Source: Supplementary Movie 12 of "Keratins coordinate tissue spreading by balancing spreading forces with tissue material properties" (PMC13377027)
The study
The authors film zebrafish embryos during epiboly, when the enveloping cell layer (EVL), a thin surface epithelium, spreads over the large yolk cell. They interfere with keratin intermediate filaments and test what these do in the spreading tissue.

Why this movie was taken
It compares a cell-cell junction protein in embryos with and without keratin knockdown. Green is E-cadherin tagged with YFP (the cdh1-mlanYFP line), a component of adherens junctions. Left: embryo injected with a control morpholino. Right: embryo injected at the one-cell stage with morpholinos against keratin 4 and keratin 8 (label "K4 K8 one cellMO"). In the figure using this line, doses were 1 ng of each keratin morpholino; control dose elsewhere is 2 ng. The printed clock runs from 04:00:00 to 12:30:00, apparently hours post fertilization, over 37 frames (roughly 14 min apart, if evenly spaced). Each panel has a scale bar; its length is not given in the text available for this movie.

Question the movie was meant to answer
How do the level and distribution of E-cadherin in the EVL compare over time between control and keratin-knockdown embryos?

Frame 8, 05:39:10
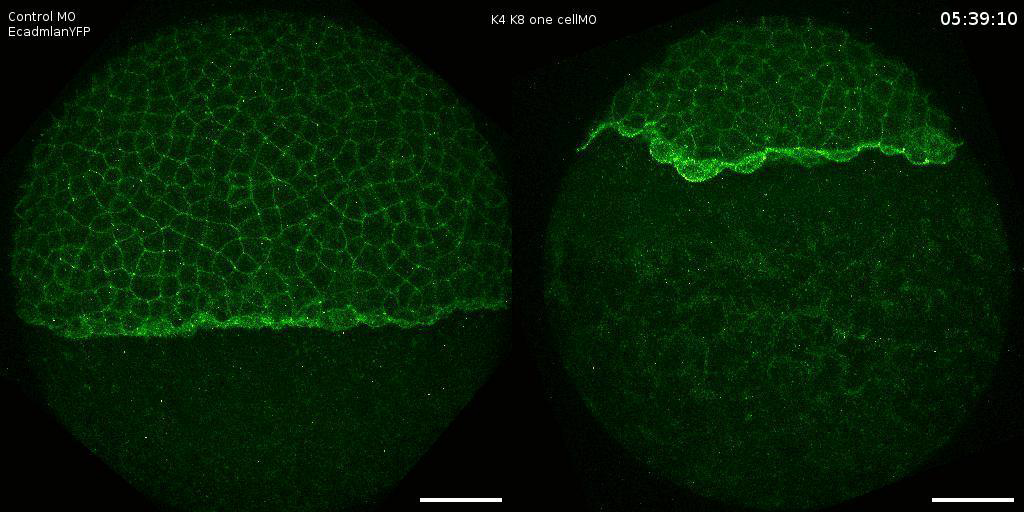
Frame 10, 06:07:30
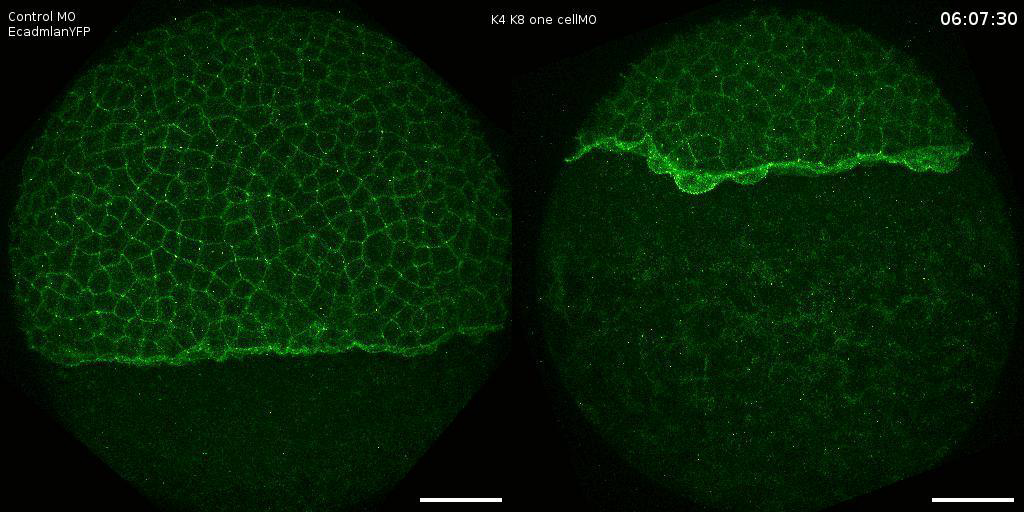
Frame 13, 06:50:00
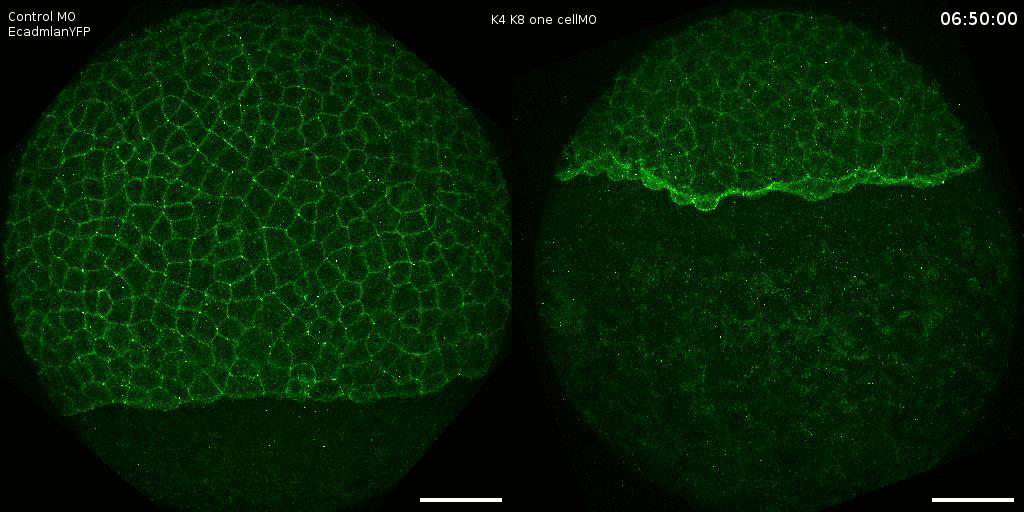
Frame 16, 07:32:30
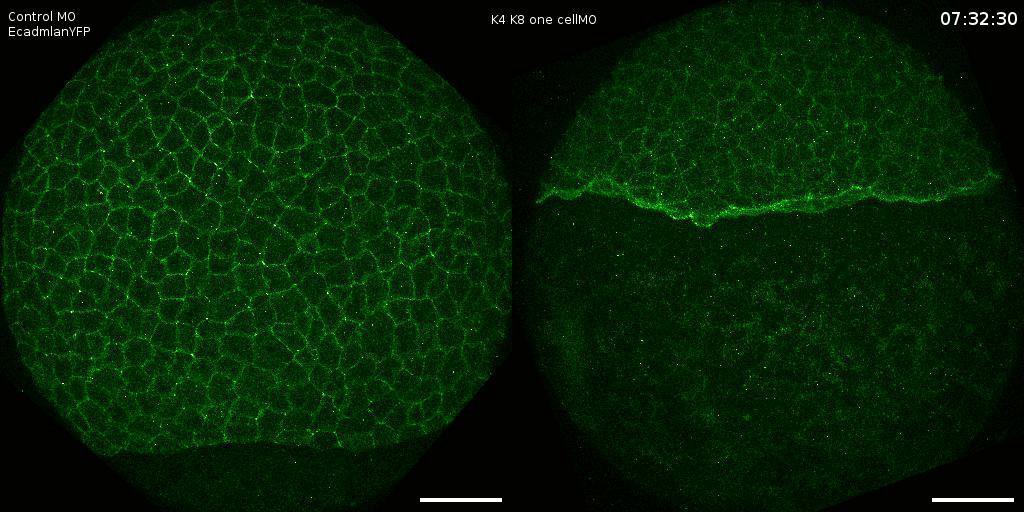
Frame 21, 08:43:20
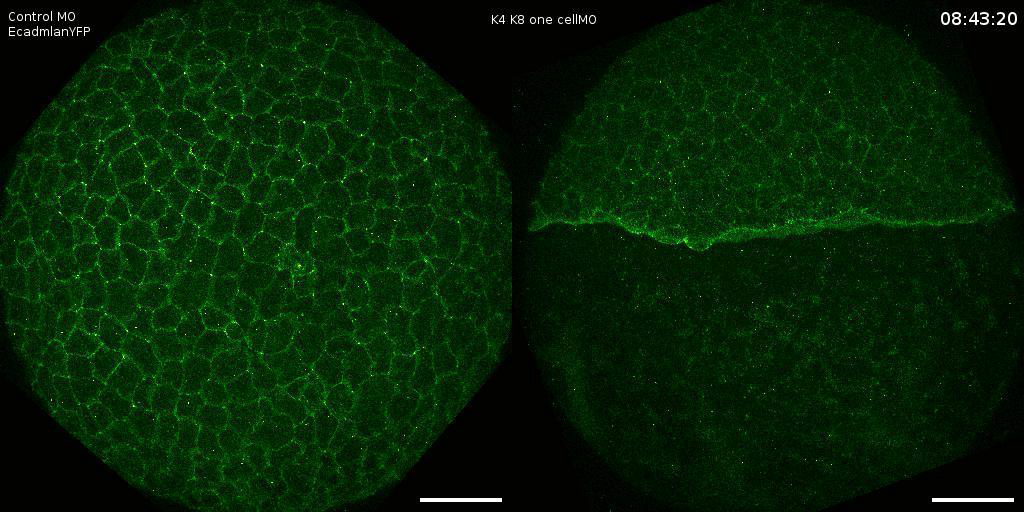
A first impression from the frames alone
Control E-cadherin outlines regain contrast while the sheet spreads fastest; knockdown outlines do not. Seen: after an early dimming shared by both embryos, control junctions become crisper and brighter while the margin moves vegetally fastest. Knockdown outlines stay level and then fade, so the difference first appears as a gain in the control. Established: in many epithelia, load on adherens junctions can recruit or stabilise cadherin complexes. Inference: keratins may be needed for E-cadherin to reinforce junctions during spreading, rather than for its basal level. Flattening of control cells toward the viewer is a strong alternative.

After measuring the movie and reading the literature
Junction E-cadherin recovers in controls, not knockdowns
In the one normal fish embryo filmed here, the glue-protein outlines of the surface cells dim and then partly brighten again as the sheet starts spreading fast, while in the one keratin-depleted embryo they never recover; the paper already plots this, and the movie cannot show the cause.

What could not be tested comes first: no membrane marker accompanies E-cadherin, the two embryos never share an apparent stage, and nothing here measures or changes force. The cause is therefore open. The movie holds one embryo of each kind.

The observation is real. Junction minus cell-interior signal in the control falls from 36.9 grey levels to 24.0 at frames 6-8, then climbs to 30.0 by frames 12-14, up in 15 of 16 tiles. Of eight patches followed with the moving tissue, junctions brightened in all eight and junction contrast in seven. Yolk brightness is flat during the early rise, and cells enlarge, so neither display gain nor crowding explains it. In the knockdown, 0 of 5 tiles rise: 20.3 to 18.8, then 14.9, later nearing the noise seen on bare yolk. Comparing frames at equal margin advance keeps the difference. Two corrections to the first reading: recovery is partial, and it is largely over by about 07:00; the junction-to-interior ratio then slips back.

Several measurements speak against a mechanical reading. The rise begins as the margin accelerates, but from frame 10 to 17, while the margin stays fast, contrast and speed are unrelated (r = -0.06). Gain is about 35% in outer tiles against 14% near the image centre, and the visible embryo cap broadens, so viewing geometry probably contributes. In Movie 8 actin outlines sharpen in control and keratin 8 morphant alike, a weak warning because that display is saturated early.

The paper already plots the finding. Fig. 3G, six control and five knockdown embryos, shows both falling to about 6 hpf, controls then rising, and knockdowns flat until about 12.5 hpf before collapsing. The knockdown embryo in the movie declines earlier than that mean. The text mentions only reduced junction proteins before rupture and concludes that keratins help junctions form and stabilise. Control E-cadherin goes on rising to about 20 hpf, well after epiboly, and Occludin-b and plakoglobin also rise in controls. I infer general junction maturation, failing in the knockdown, over a response to spreading speed; the step-like rise here counts against it. Movie 13's knockdown shows no visible surface outlines, making it a poor comparison.

Elsewhere, keratin 19 loss lowers surface E-cadherin in cultured cells, and fly amnioserosa adds E-cadherin as contacts lengthen. Only the idea of a load-triggered step near 6 hpf remains new, and this movie cannot test it. I score it low.

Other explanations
Probabilities as main cause; contributors may coexist.
1. Geometry and optics - flattening of cells and cap toward the objective (about 20% main, about 45% as contributor). FOR: gain is largest on the tilted animal side, 14% near the image centre, and the visible disc widens, 427 to 452 px at row 120, frames 1 to 19; in Movie 8 actin outlines also gain contrast in control (20.7 to 37.6) and keratin 8 morphant (16.5 to 27.5, later 33.0), though that display is saturated early. AGAINST: gain in fixed tiles and followed patches, flat yolk; correlation with radius (0.40) weaker than with row. Row, margin distance and angle are confounded.
2. Load-dependent E-cadherin reinforcement requiring keratin, the reader's idea (about 10%). FOR: onset coincides with margin acceleration; the gap persists at equal margin advance. AGAINST: r=-0.06 after frame 10; continued rise after epiboly in Fig. 3G; no force or rescue test.
3. Stage mismatch or general ill health of the knockdown (about 10% main, about 40% as contributor). FOR: apparent stages never overlap, knockdown margin at most row 259, control starts at row 293; knockdown dies by frames 35-37. AGAINST: Fig. 3G averages 6 and 5 embryos; gap persists at equal advance.
4. Crowding of junctions per area: rejected, segmented control cells grew, median 245 to 317 px.

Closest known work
Nearest: PMC13377027 itself (opened): same dip, control-only rise and timing, plotted in Fig. 3G. Left as new: only a spreading- or load-timed reading of the rise, untested. PMC7801129 (opened, passages): keratin 19 loss in MCF7 lowers surface E-cadherin through internalisation; same direction, cultured cancer cells, no spreading sheet. PMC3817131 (opened, passages): fly amnioserosa adds E-cadherin as contacts lengthen (1.8-fold total) while local density falls; no keratin. PMC2700972 (opened, passages): epcam mutant EVL has reduced membrane E-cadherin at 90% epiboly; same tissue, other gene. PMC10912589 (opened, passages): MZvgll4a EVL has lower E-cadherin at sphere, to a lesser extent than actin and beta-catenin. PMC3268089 (opened, passages): EVL desmosomes absent in early epiboly, present at shield, supporting junction maturation near 6 hpf. PMC2853574 (listing only, not opened): Pak/PIX pathway maintains E-cadherin at junctions in epiboly.

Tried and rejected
Display rescaling: control yolk flat during the early rise. Duplicate frames: none. Saturation: small and steady. Crowding: cells enlarge. Knockdown as pure noise: above the yolk null at frames 6-13, close to it later. True stage matching by margin: impossible, ranges do not overlap; matching by distance advanced was possible and kept the gap. Control margin fits after frame 18 are invalid because the margin leaves view. Speed-contrast coupling fails in frames 10-17. Pure radial optics: not separable from row. Literature searches found no closer paper.

